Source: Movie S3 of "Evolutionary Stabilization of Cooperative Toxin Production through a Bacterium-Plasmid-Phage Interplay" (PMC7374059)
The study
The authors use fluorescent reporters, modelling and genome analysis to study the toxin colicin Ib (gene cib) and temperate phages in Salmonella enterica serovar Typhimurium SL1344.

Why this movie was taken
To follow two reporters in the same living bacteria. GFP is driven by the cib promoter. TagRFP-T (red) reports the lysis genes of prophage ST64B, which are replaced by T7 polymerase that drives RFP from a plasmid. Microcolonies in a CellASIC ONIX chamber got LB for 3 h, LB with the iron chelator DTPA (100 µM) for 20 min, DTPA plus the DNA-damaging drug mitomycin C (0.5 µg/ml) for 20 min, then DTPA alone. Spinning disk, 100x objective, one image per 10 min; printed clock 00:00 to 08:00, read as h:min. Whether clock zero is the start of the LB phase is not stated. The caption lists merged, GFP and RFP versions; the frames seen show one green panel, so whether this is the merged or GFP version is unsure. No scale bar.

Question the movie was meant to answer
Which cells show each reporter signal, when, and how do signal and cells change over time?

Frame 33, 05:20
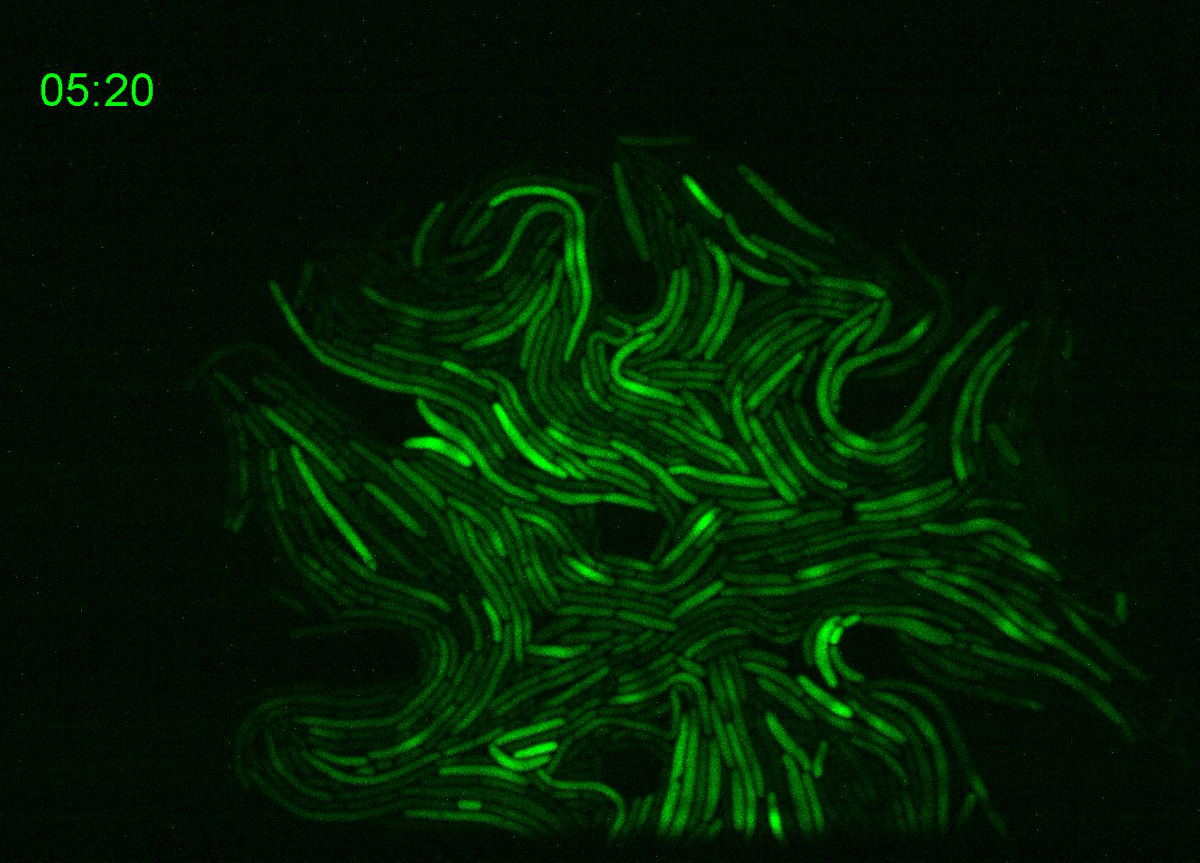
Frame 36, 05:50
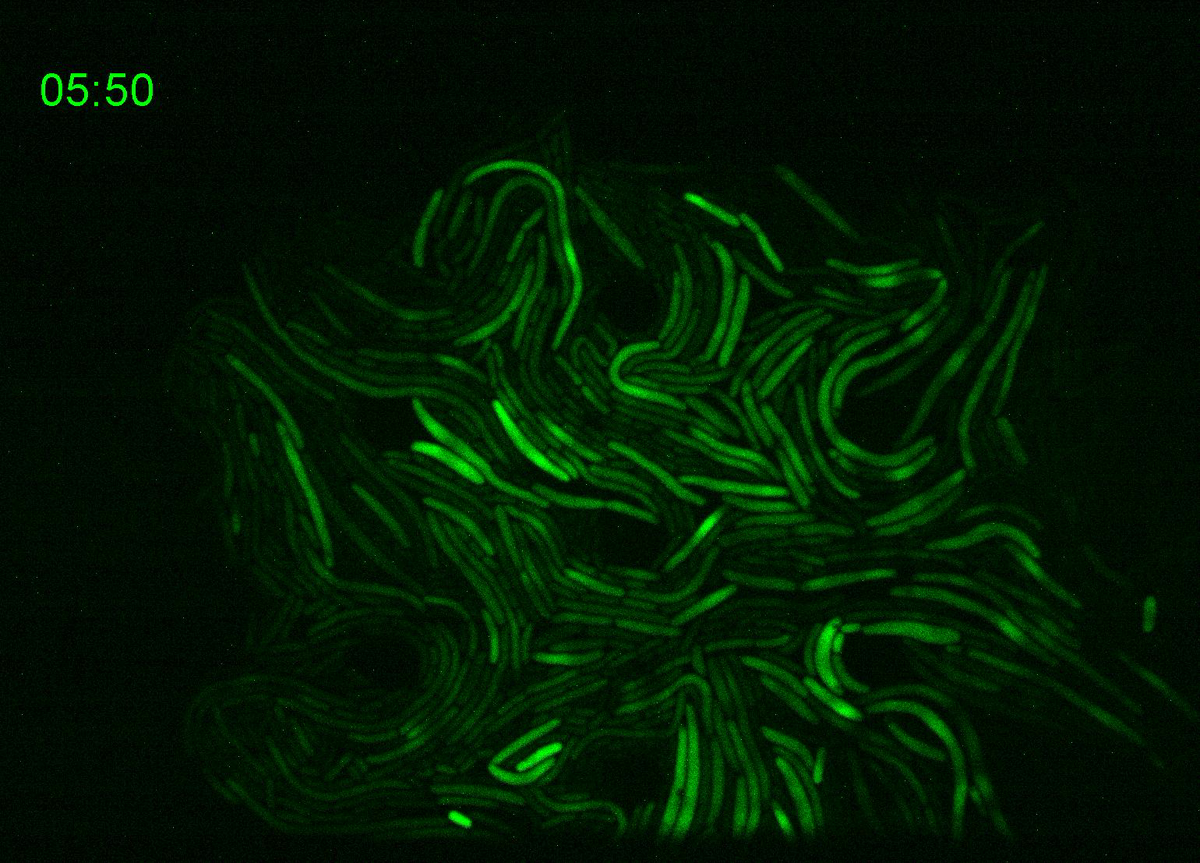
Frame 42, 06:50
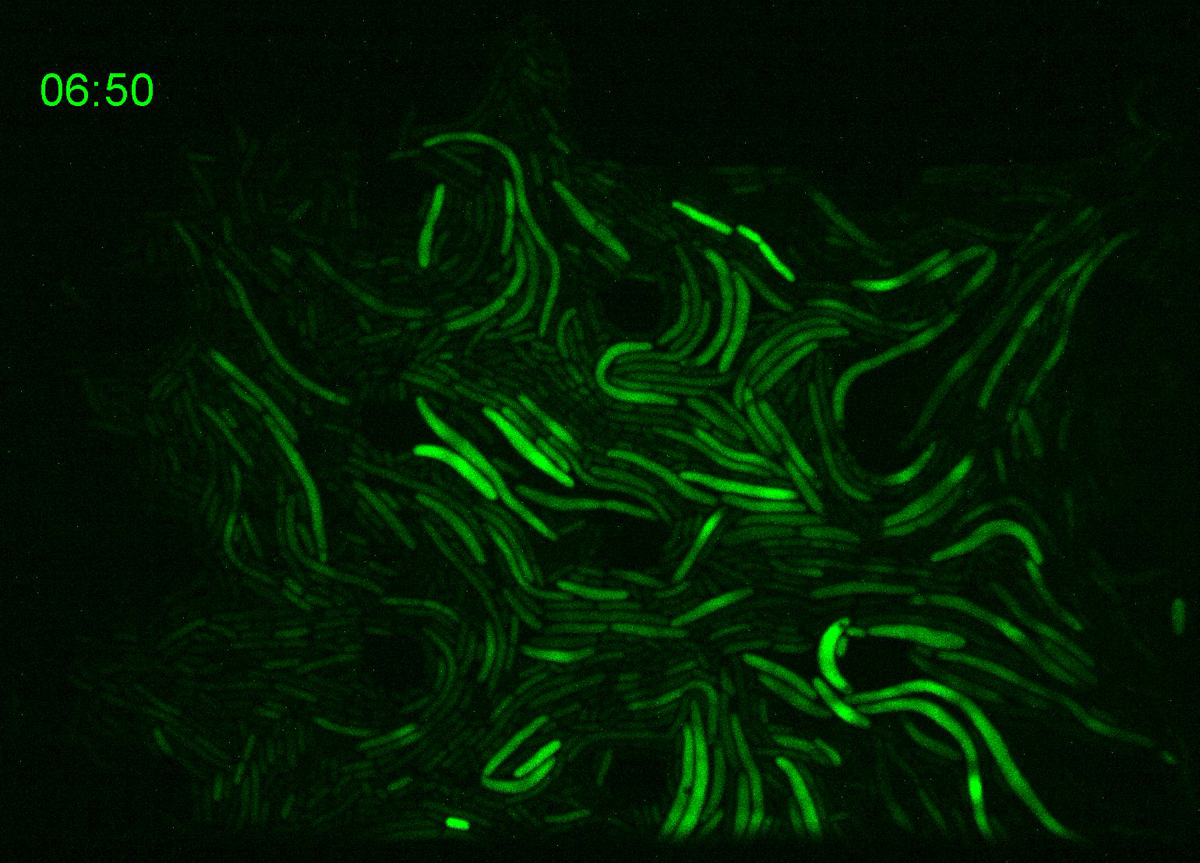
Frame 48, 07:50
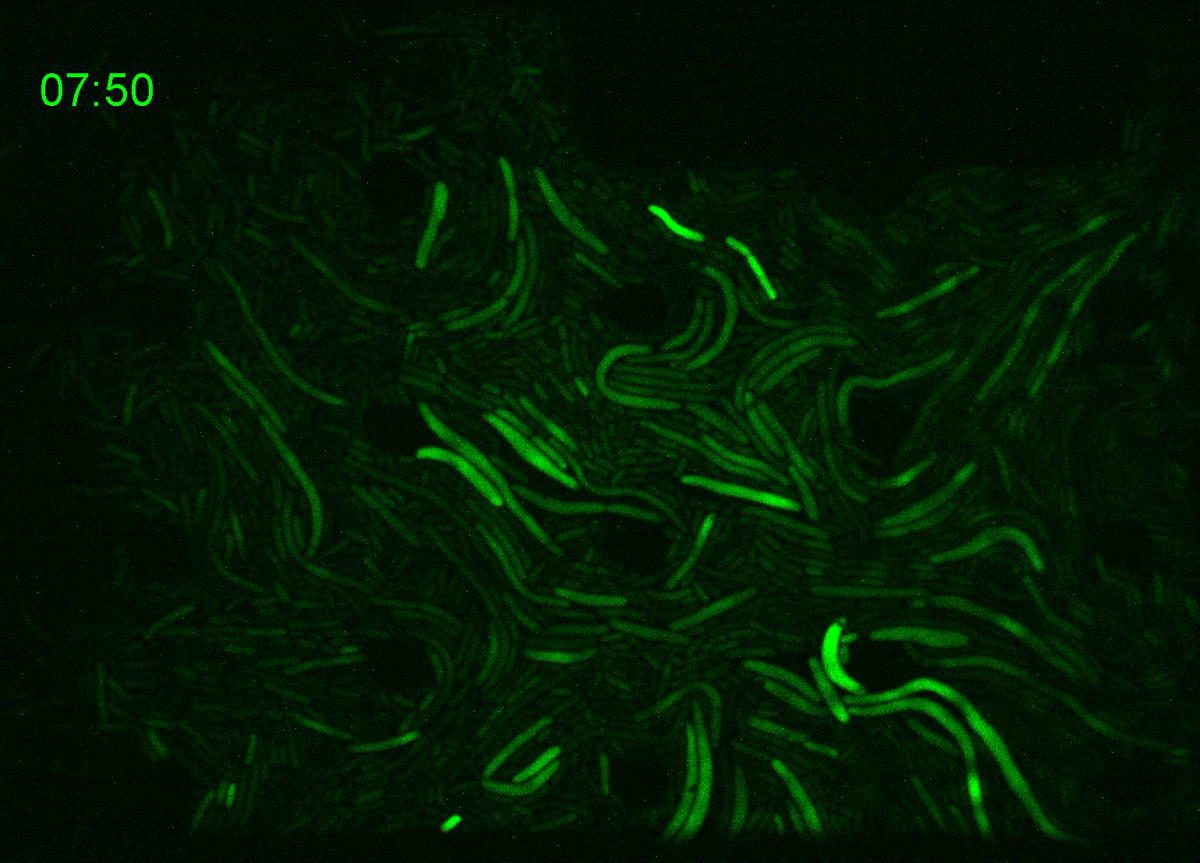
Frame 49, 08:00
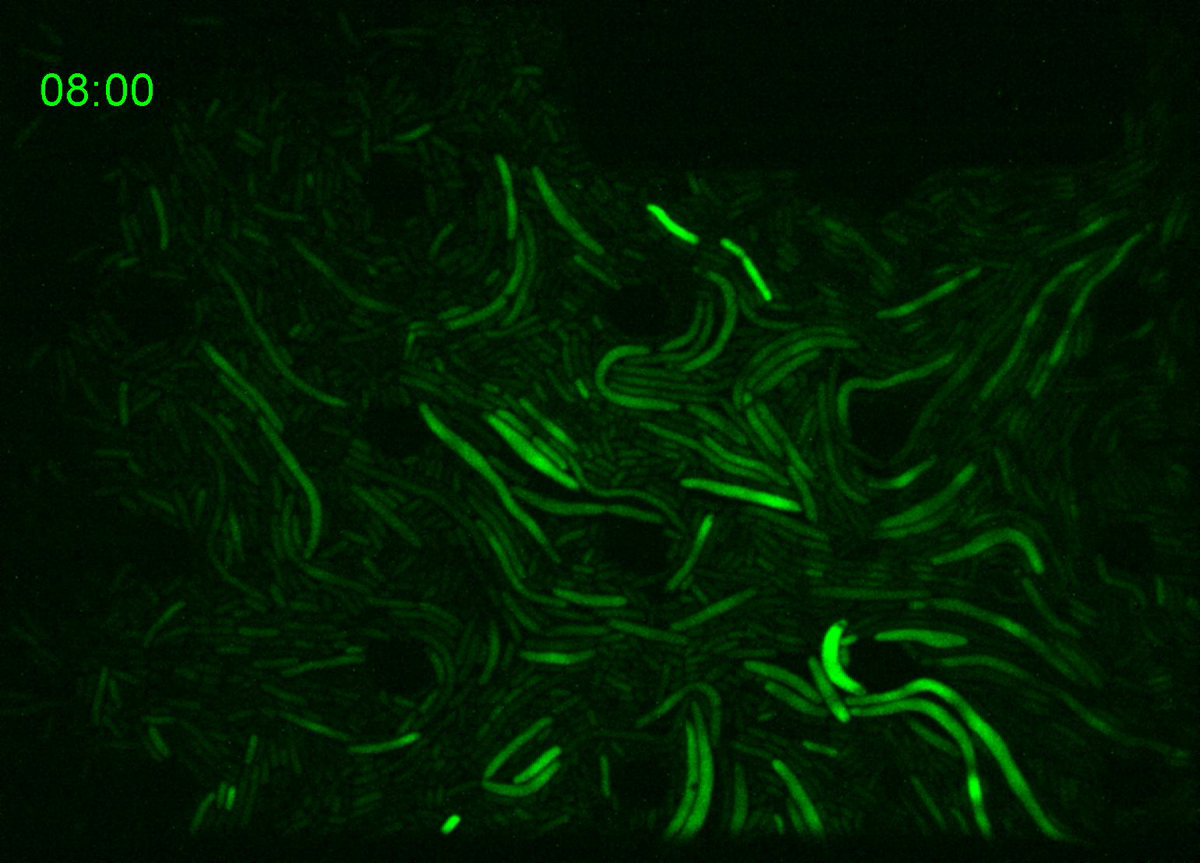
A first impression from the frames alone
Single filaments vanish one by one, hours after the expected mitomycin C pulse and with no link to GFP level. Seen: individual filaments disappear within one 10-min step from 06:10 to 08:00 while touching neighbours keep their place; two far apart go in the last step. Some much brighter cells outlast them. Inference: these look like lysis, spread over two hours, and some come after GFP in the population has begun to fall. If the schedule of the sister movies applies, the losses start over two hours after mitomycin C was removed. Because ST64B lacks its lysis genes here, another prophage, slow envelope failure of long cells, or detachment must be considered. Colicin dose alone does not set the time.

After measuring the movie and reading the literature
Stressed Salmonella filaments vanish singly over hours
After a short DNA-damaging pulse, individual long Salmonella cells lose all their green signal between one image and the next, scattered over more than two hours; this is most likely the prophage-driven bursting the authors describe in wild type, continuing in a strain that lacks one prophage's lysis genes.

Salmonella SL1344 releases colicin Ib when a prophage bursts the cell. In Movie S3 the lysis genes of one prophage, ST64B, are replaced by a reporter. The first reader saw filaments vanish one at a time, late, without regard to GFP level.

What cannot be tested comes first. The file has GFP only: no transmitted light, dye or RFP, so lysis and the responsible prophage are inferred. The prophage-cured control S2 stops at 06:50; S3 runs to 08:00.

The vanishing is real. At all 5 of 5 named sites a long cell is lost in one 10-min step while neighbours stay. Boxes confirm 3 of 5 (for example 146 to 27 beside a neighbour at 113 to 120); at hook and arc neighbours mask the fall. A motion-corrected test flags 4 of 5. Over frames 37-49 it gives 83 loss regions forwards in time against 10 backwards. Excess loss starts about 05:40. These are regions, and only 65 of 120 synthetic erasures were recovered, so this is no cell count.

Prophage lysis is the best explanation, about 75%. In wild type (S1) 4 of 4 inspected filaments vanish the same way, and in 2 of 4 bright field clearly shows the outline gone and short cells in its place. In S2 many long bright filaments persist. Against: S2's forward loss area per step is as large as S3's, because its filaments slide; what differs is direction, 118 forward against 240 backward, so a few lyses there are not excluded. S1 prints mitomycin at 03:20-03:30, off by 03:40; on that schedule S3's losses run from about 2 to over 4 h after removal.

This is mostly known. The authors report staggered lysis of wild-type cells from within 2 h, with some cells unlysed at the end (Fig 2A). For the S3 strain, the text read and Fig S2 treat reporter overlap only. Continued lysis is expected, as Gifsy-1 and not ST64B dominates killing by ciprofloxacin in a related strain, and lysis time varies among identical lambda lysogens, by minutes.

The link to GFP is unresolved. Whole segments show none: 2 of 115 lost in the brightest fifth, 5 of 493 in the rest. Pixels suggest that the brightest tenth is spared, unlike wild type, but the prophage-cured movie gives the same curve, so I do not claim it. What remains new is small: in this one movie, staggered loss goes on for over two hours without ST64B's lysis genes.

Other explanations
1. Motion, rotation out of the optical section, or detachment: about 10%. For: S2 has such hits. Against: neighbours on both sides stay and nothing reappears (0 backward regions in the last six steps). Not excluded for colony-edge events.
2. Phage-independent envelope failure of long damaged cells: about 10%. For: no control after 06:50, no lysis-gene-free strain of this background. Against: S2 filaments as long and bright persist to 06:50.
3. Division into short dim cells: about 3% as main cause. Rods take over near (480,480) in frames 38-41, but this does not erase a whole filament's GFP in one step.
4. Bleaching, scaling, focus: about 1%; losses are local.
5. Secondary phage or ColIb killing: about 1%; colony is clonal, lysogenic and carries the plasmid (inference; untested).

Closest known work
Nearest: PMC7374059 (source, opened): same single-cell, staggered, prophage-dependent lysis in wild type. Left as new: only that it continues, to 08:00, in the ST64B lysis-gene replacement strain.
PMC10433948 (opened, passages): S. Typhimurium 14028, ciprofloxacin; Gifsy-1 lysis genes dominate killing, ST64B, Gifsy-2 and Gifsy-3 negligible. Makes the continued lysis expected; differs in strain, drug and survival counts in place of imaging.
PMC3166277 (opened, passages): lysis-time spread among identical induced lambda lysogens (65 min, SD 3.2; SD to about 18 with weak late promoter). Same stochastic kind, much tighter.
PMC7055308 (opened, passages): colicin E2, lysis 120-150 min after mitomycin C in a strain without reporter plasmid; a colicin-encoded lysis gene, absent in ColIb.
PMC4353708, PMC5292716, PMC4675545: search results only, not opened.

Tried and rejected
Fixed boxes failed at hook and arc. Mean brightness of lost regions (median 43rd percentile) rejected as biased by dim cell edges. Ridge-pixel loss by brightness kept but not trusted, since S2 gives the same curve and whole-segment counts do not agree. Segment counting (over 60% of ridge lost) found only 7 of 608 in S3, 4 of 177 in S1, 0 of 69 in the four S2 steps sampled: too few to rank brightness. Loss area alone rejected as lysis measure because S2 matches S3. Fig S2 field is not the S3 field by eye, so RFP could not be assigned. GFP from a plasmid promoter is not colicin dose; the colicin-dose claim is untested.

